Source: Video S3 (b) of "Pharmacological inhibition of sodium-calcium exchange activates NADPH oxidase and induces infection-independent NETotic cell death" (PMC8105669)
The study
The authors treat neutrophils isolated from the blood of healthy human volunteers with amiloride and related drugs, and test how these affect intracellular ions, reactive oxygen species and the release of neutrophil extracellular traps.

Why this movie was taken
It is most likely the vehicle control (DMSO in culture medium, added at time 0) for matching movies of drug-treated cells. This is inferred from file order and the green colour; the frames carry no treatment label, so another treatment is possible. Living cells in a glass-bottom dish were loaded with a calcium dye (Fura Red AM) and a sodium dye (CoroNa Green AM); this single panel shows the sodium channel. Green: CoroNa Green, brighter when intracellular sodium rises. Blue: cell nuclei, Hoechst 33342. One image every 20 s; printed clock in min:s, 00:00 to 08:40. Scale bar 10 µm.

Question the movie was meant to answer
Does the intracellular sodium signal change over time after the addition at time 0, and if so, when and in which cells?

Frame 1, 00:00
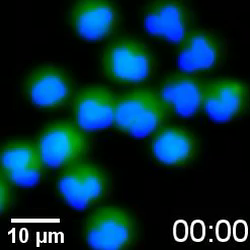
These are human blood neutrophils, short-lived phagocytes that kill microbes by engulfing them, producing oxidants and, when strongly stimulated, releasing their chromatin as extracellular traps. Like other animal cells, they keep cytosolic sodium well below the level outside: the Na⁺/K⁺-ATPase pumps it out, while exchangers such as NHE1 let it in as they export acid. Amiloride-type drugs block NHE1 and, depending on the compound, other sodium pathways. The matching movies test whether such drugs shift this balance; this one, probably the vehicle control, shows what sodium does without them.

At time 0 the cells look intact and resting. About fourteen neutrophils lie in view, with another cut off at the edge, and their Hoechst-stained nuclei are compact, many bi- or trilobed, with none of the swelling or spreading of chromatin expected in trap formation. CoroNa Green gives a modest cytoplasmic signal, consistent with low sodium. It varies between cells, being faintest in a few with clearly lobed nuclei, but one dye intensity cannot separate sodium from dye loading or focus. The signal sits on the same side of most nuclei, which suggests an offset between channels rather than shared cell polarity. The informative measure will be each cell's change from this baseline.

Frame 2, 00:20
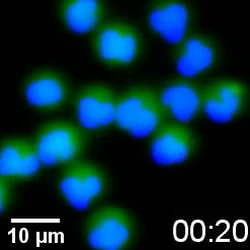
The neutrophils show no shared sodium response in the first 20 s: CoroNa Green stays modest, with no rise or fall across the group, so sodium entry and pumping probably remain close to balance. Where the cytoplasmic signal looks redistributed, as in the cell below the central pair, the nucleus has also turned or changed shape and exposed more cytoplasm, so this need not be sodium entry.

What does change is position. One upper neutrophil shifts by about 4–5 µm and its neighbour by about 3 µm, while the heart-shaped cell and several others hardly move, which rules out simple stage drift. That pace, roughly 13 µm/min for the faster cell, is within the range known for crawling neutrophils, but loosely attached cells could also be nudged by fluid from the addition. Several nuclei rearrange or rotate their lobes yet stay compact, as expected of a flexible nucleus in a living cell, with no sign of chromatin release.

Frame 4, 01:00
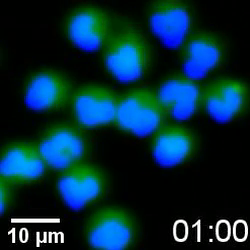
Sodium handling still looks close to steady in most neutrophils one minute after the addition: CoroNa Green stays within a few percent of its starting level. The exception is the middle cell of the lower-left group, which dims by about 20% between 00:40 and 01:00. Its nucleus opens around a central gap over the same time, and the calcium dye dims in the same step in the matching recording of these cells, so a change of cell shape or focus explains this better than sodium export. The cell right of the central pair is about 8% brighter than at the start, but its calcium dye has risen too, so that also need not be sodium.

The two upper neutrophils reverse. Having jumped one way in the first 20 s, each now travels back by about 4 µm in 40 s (6 µm/min), and the second ends within about 1 µm of where it began, with a faint cytoplasmic extension behind it. A shared jump and return suggests that loosely attached cells were pushed by the addition and settled back, although crawling with a change of direction is possible. The lower heart-shaped cell barely moves.

The nucleus right of the central pair opens into a hook, probably bent by the cytoskeleton or turning. Chromatin remains compact, with no sign of release.

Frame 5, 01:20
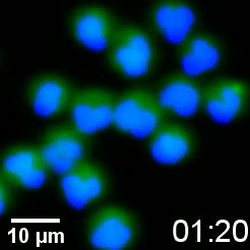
The neutrophils show no sodium rise: CoroNa Green is now a few percent below its starting level in most cells, a drop too small to read as sodium export with a dye that can bleach or leak. The left-hand cell supports the earlier reading that nuclear position shapes the visible signal. Its nucleus slides about 2 µm back into the cytoplasm it had uncovered, and dye again surrounds it. The left cell of the central pair does something different. It has lost about 16% of its brightness since the start while its dye-filled area has grown by about a quarter, so its total signal has fallen much less. It is probably flattening and spreading, which thins the dye without needing sodium to leave.

Movement is less uniform now. The second upper neutrophil turns, its nucleus shifting about 2.5 µm while its dye-filled body moves only about 1.3 µm (4 µm/min); the left-hand and central nuclei move in other directions. One fluid push would not easily explain this; active crawling and cytoskeletal forces inside each cell fit better.

The hook right of the central pair has closed, by bending, rotation or focus. In the middle cell of the lower-left group a dim centre still marks the gap between lobes, now blurred, while the far lower-left nucleus separates into two clearer lobes. None shows chromatin spreading.

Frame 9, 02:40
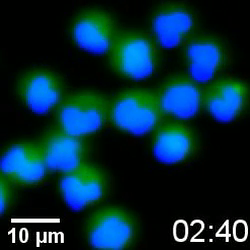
Over these 80 s the neutrophils keep reorganising without a clear sodium response. CoroNa Green has drifted to about 5% below its start in the typical cell, with no step in time, so entry and pumping probably remain near balance. In the second cell from the left along the top, the nucleus narrows and shifts toward one side, uncovering a crescent of cytoplasm about 2 µm wide while the cell's mean signal hardly changes. The far lower-left nucleus likewise unfolds around a notch filled with dye, so both brighter-looking areas can be explained by geometry.

The left cell of the central pair moves about 2.5 µm away from its partner, mostly after 01:40. Its cytoplasm travels with the nucleus, so this is displacement of the whole cell, probably slow crawling. It also keeps spreading: its dye-filled area is now roughly 40% larger than at the start and its brightness about 20% lower, while its total signal is nearly preserved, as expected if the cell flattens. The bottom cell stays put, arguing against stage drift.

The top-right nucleus opens from a heart into distinct lobes, consistent with bending or rotation. In the middle cell of the lower-left group the gap between lobes is clear at 01:40–02:20 and obscured now, with chromatin still compact, so lobe rearrangement or focus fits better than trap formation.

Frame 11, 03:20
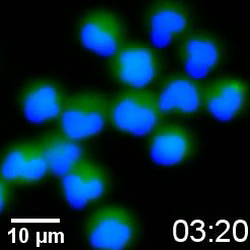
The neutrophils keep moving and reshaping while CoroNa Green shows no shared rise, only a slow drift to about 6% below its start, so by 03:20 there is still no sign that sodium entry has outpaced export. The second cell along the top tests the earlier geometric reading. Its nucleus broadens and shifts about 1.6 µm, and the cytoplasmic crescent exposed by 02:40 shrinks again. Dye being covered as the nucleus spreads explains this without a fall in sodium.

The middle cell of the lower-left group dims to about two thirds of its starting brightness, its lowest so far. Its Hoechst-stained nucleus blurs at the same time and its calcium dye, in the matching recording, dims too, so the cell has probably tilted or moved partly out of focus.

The left-hand cell moves about 2 µm, steadily over both 20 s steps (3 µm/min), with cytoplasm and nucleus together, and the top-left cell moves about 1.5 µm in a different direction. The right cell of the central pair and the bottom cell stay put, so slow crawling of individual cells fits better than drift or one fluid push.

In the cell right of the central pair, the nucleus opens progressively from a compact mass into an arch. Cytoskeletal bending or rotation of its lobes probably explains this; the outline stays sharp, with no sign of chromatin release.

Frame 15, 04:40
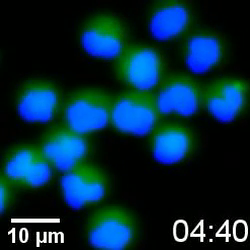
Sodium entry shows no sign of outrunning export nearly five minutes after the addition: CoroNa Green is about 9% below its start in the typical cell, a slow shared drift rather than a response, even as nuclei keep shifting. The second cell along the top supports the geometric reading by reversing an earlier change: its nucleus narrows after 04:20 and the cytoplasmic crescent reappears, so dye has been exposed, covered and exposed again. The left cell of the central pair moves back toward its partner by about 1.6 µm. Its nucleus goes slightly further than its cytoplasmic edge, leaving a thinner band of visible dye. The bright spot in the far-right cell persists without spreading.

Lobe rearrangement continues in both directions. The top-right nucleus folds or rotates from two lobes into a compact oval after 04:00, while the blurred nucleus in the middle of the lower-left group resolves into three lobes, probably by turning and coming into focus. That cell's CoroNa Green recovers part of its loss as the nucleus sharpens, as expected if focus caused the dimming. Its compact, defined chromatin further weighs against trap formation. The bottom cell stays put, so these are movements of individual cells, probably driven by their cytoskeletons.

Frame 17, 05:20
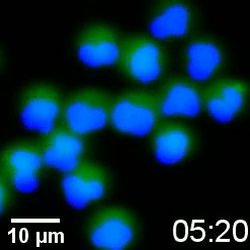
The neutrophils show no new sodium signal while several move or refold their nuclei, mostly after 05:00. CoroNa Green is nearly unchanged over these 40 s, about 9% below its start in the typical cell. The left-hand cell now shows a broad cap of dye, but its nucleus has shifted nearly 2 µm away from that side with little movement of the outer cytoplasmic edge, and the cell's mean signal barely changes. Uncovered cytoplasm therefore explains the cap better than sodium entry.

The top-left cell moves about 2 µm with its cytoplasm, mainly in the last 20 s (roughly 5 µm/min), while its neighbour moves about 1 µm in nearly the opposite direction. The central pair and bottom cell barely move, so individual crawling remains more likely than drift or flow.

The far lower-left nucleus, lobed around a dye-filled notch at 04:40, swings and straightens in two steps into a two-lobed dumbbell, while its neighbour in the middle of the group keeps its three lobes. The compact top-right nucleus reopens into a notched wedge. These changes probably reflect bending or rotation, with chromatin still confined. The far-right cell's bright spot looks slightly fainter at 05:20, but one frame cannot distinguish focus from dye loss.

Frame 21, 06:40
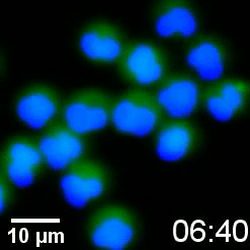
The neutrophils keep shifting and refolding their nuclei, yet CoroNa Green shows no rise, only the same slow drift to about 10% below its start, so sodium entry has probably not outpaced export. The left-hand cell loses its broad cap of dye by 05:40, when its nucleus slides back nearly 2 µm in one 20 s step, supporting uncovered cytoplasm over sodium entry. In the top-left cell the nucleus moves into its cap more gradually, about 1.5 µm by 06:40. The second cell along the top moves its nucleus away by almost 2 µm until 06:00, its body going part of the way with it; the nucleus then returns, leaving dye more evenly around it.

Right of the central pair, the nucleus puts out a side lobe by 06:00 that merges into a rounded outline by 06:40; the uppermost nucleus bends into a comma, then a broad arch. Cytoskeletal bending or rotation probably explains both, and the chromatin stays compact.

The far-right cell's bright spot regains its contrast by 06:00, so its slight dimming at 05:20 was not lasting dye loss and probably reflected focus. The bottom cell and central pair stay put, again arguing against drift.

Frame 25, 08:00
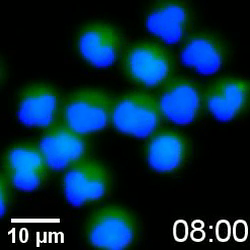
Eight minutes after the addition, CoroNa Green has fallen slowly to about 13% below its start in the typical neutrophil and has not risen in any as a step, while the cells keep moving and refolding their nuclei. The calcium dye falls by about a tenth in the matching recording of the same cells, so bleaching or leakage of dye explains this better than sodium export, although a small fall in sodium cannot be excluded. In the top-left cell the nucleus withdraws by 07:00, then bends around a dye-filled notch. The cap it had covered reappears, again pointing to exposed cytoplasm rather than sodium entry.

The cell below the central pair moves about 3 µm after 07:00 at a fairly steady pace, its rim of dye travelling with the nucleus, consistent with slow crawling. The uppermost nucleus shifts about 2 µm, mostly between 07:20 and 07:40, but its faint cytoplasm makes whole-cell movement harder to confirm. The bottom cell and central pair stay put.

Right of the central pair, a rounded nucleus opens into three lobes by 07:00 and is compact again by 08:00. Such rapid reversal fits bending or rotation of linked lobes, not the progressive chromatin spreading of trap formation.

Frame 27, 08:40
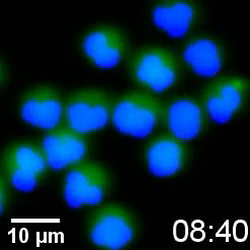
The neutrophils end the recording without a sodium rise: at 08:40 CoroNa Green is lower than at the start in all fourteen cells, by about 12% in the typical one. So even and gradual a loss fits bleaching or leakage of the dye, which is known to escape from other cells (PMC5045488), at least as well as a small fall in sodium. In the lower-left dumbbell-shaped nucleus, the upper lobe swings away from one side, so dye now shows there instead of mainly beside the opposite notch.

The nucleus right of the central pair moves about 3.2 µm at a steady 5 µm/min while compacting into an oval, and its faint cytoplasm follows by a similar distance. The second cell along the top moves nearly 2 µm with its rim of dye, mostly after 08:20. The bottom cell and central pair stay put, so individual crawling still fits best.

If this is the vehicle control, it shows what dye loss and nuclear movement produce without drug. Chromatin remains compact; the Hoechst outlines are about a tenth larger than at the start, which continued staining or slight flattening could explain. Trap formation usually takes tens of minutes to hours (PMC5423591), so this says little about later release.

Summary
Resting neutrophils keep cytosolic sodium low because the Na⁺/K⁺-ATPase exports what exchangers such as NHE1 let in. If the two stay matched, CoroNa Green should stay roughly constant. Here it never rises across the group; it drifts slowly down, by about 12% in the typical cell from 00:00 to 08:40. The calcium dye falls by about a tenth in the matching recording of the same cells, so bleaching or leakage is the likelier cause, and sodium probably stayed near balance.

The cells are nevertheless active. Two upper neutrophils jumped 3–5 µm in the first 20 s and travelled back about 4 µm by 01:00, probably pushed by the addition and settling again. Later shifts went in different directions, mostly at 3–5 µm/min, which fits slow crawling. The bottom cell and lower heart-shaped cell stayed put throughout, ruling out simple stage drift.

Lobed nuclei bent, turned and slid within the cytoplasm, repeatedly covering and uncovering dye. In the left-hand cell around 05:20–05:40 a broad cap came and went while the cell's mean signal hardly changed. Chromatin stayed compact, with no sign of trap release.

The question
The movie answers the question for large changes: there is no sodium rise after time 0, and no step in time shared by the cells. The typical signal is about 96% of its start at 01:20, 94% at 03:20, 90% at 06:40 and 88% at 08:40, and all fourteen cells end lower. Two cells fall further. The left cell of the central pair loses about a quarter of its brightness, mostly by 02:40, while spreading over a larger area. The middle cell of the lower-left group loses 20% between 00:40 and 01:00, then blurs and partly recovers. The calcium dye falls with CoroNa Green in both, so shape or focus is the likely cause.

The study's other sodium movies, matched to treatments by file order, show what a response looks like. With EIPA the typical cell loses more than half its signal; with ionomycin the brightest cells rise by about half within 3 min. Neither pattern appears here.

The limits are real. CoroNa Green is a single-intensity dye that leaks from other cells (PMC5045488), so a sodium change of roughly 10% of signal cannot be separated from dye loss. The vehicle treatment is inferred from file order and from the companion movie of the same cells.

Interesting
1. Some nuclei change outline within 20–80 s and then reverse. The nucleus right of the central pair forms an arch (03:20), a rounded mass (06:40), three lobes (07:00) and an oval (08:40). Cytoskeletal forces may be bending linked lobes. I am confident of the shape change, less so of bending versus rotation. Three-dimensional imaging with and without latrunculin or nocodazole would test this.

2. CoroNa Green starts about a third fainter in three right-hand cells, the uppermost, its heart-shaped neighbour and the one right of the central pair, than in the others. They could hold less sodium, or simply have loaded less dye. The calcium dye is also weak in these three cells, which favours loading. Calibrating each cell with gramicidin at set sodium levels, or lifetime imaging of a suitable sodium dye, could separate these.

3. The far-right cell keeps a bright spot beside one lobe, dimming only slightly at times, as at 05:20. The calcium dye is strongly concentrated at the same place, so dye held in a compartment, thicker cytoplasm or attached debris fits better than a local sodium store. Its persistence is clear, its identity a guess. Organelle co-staining and optical sectioning would help.

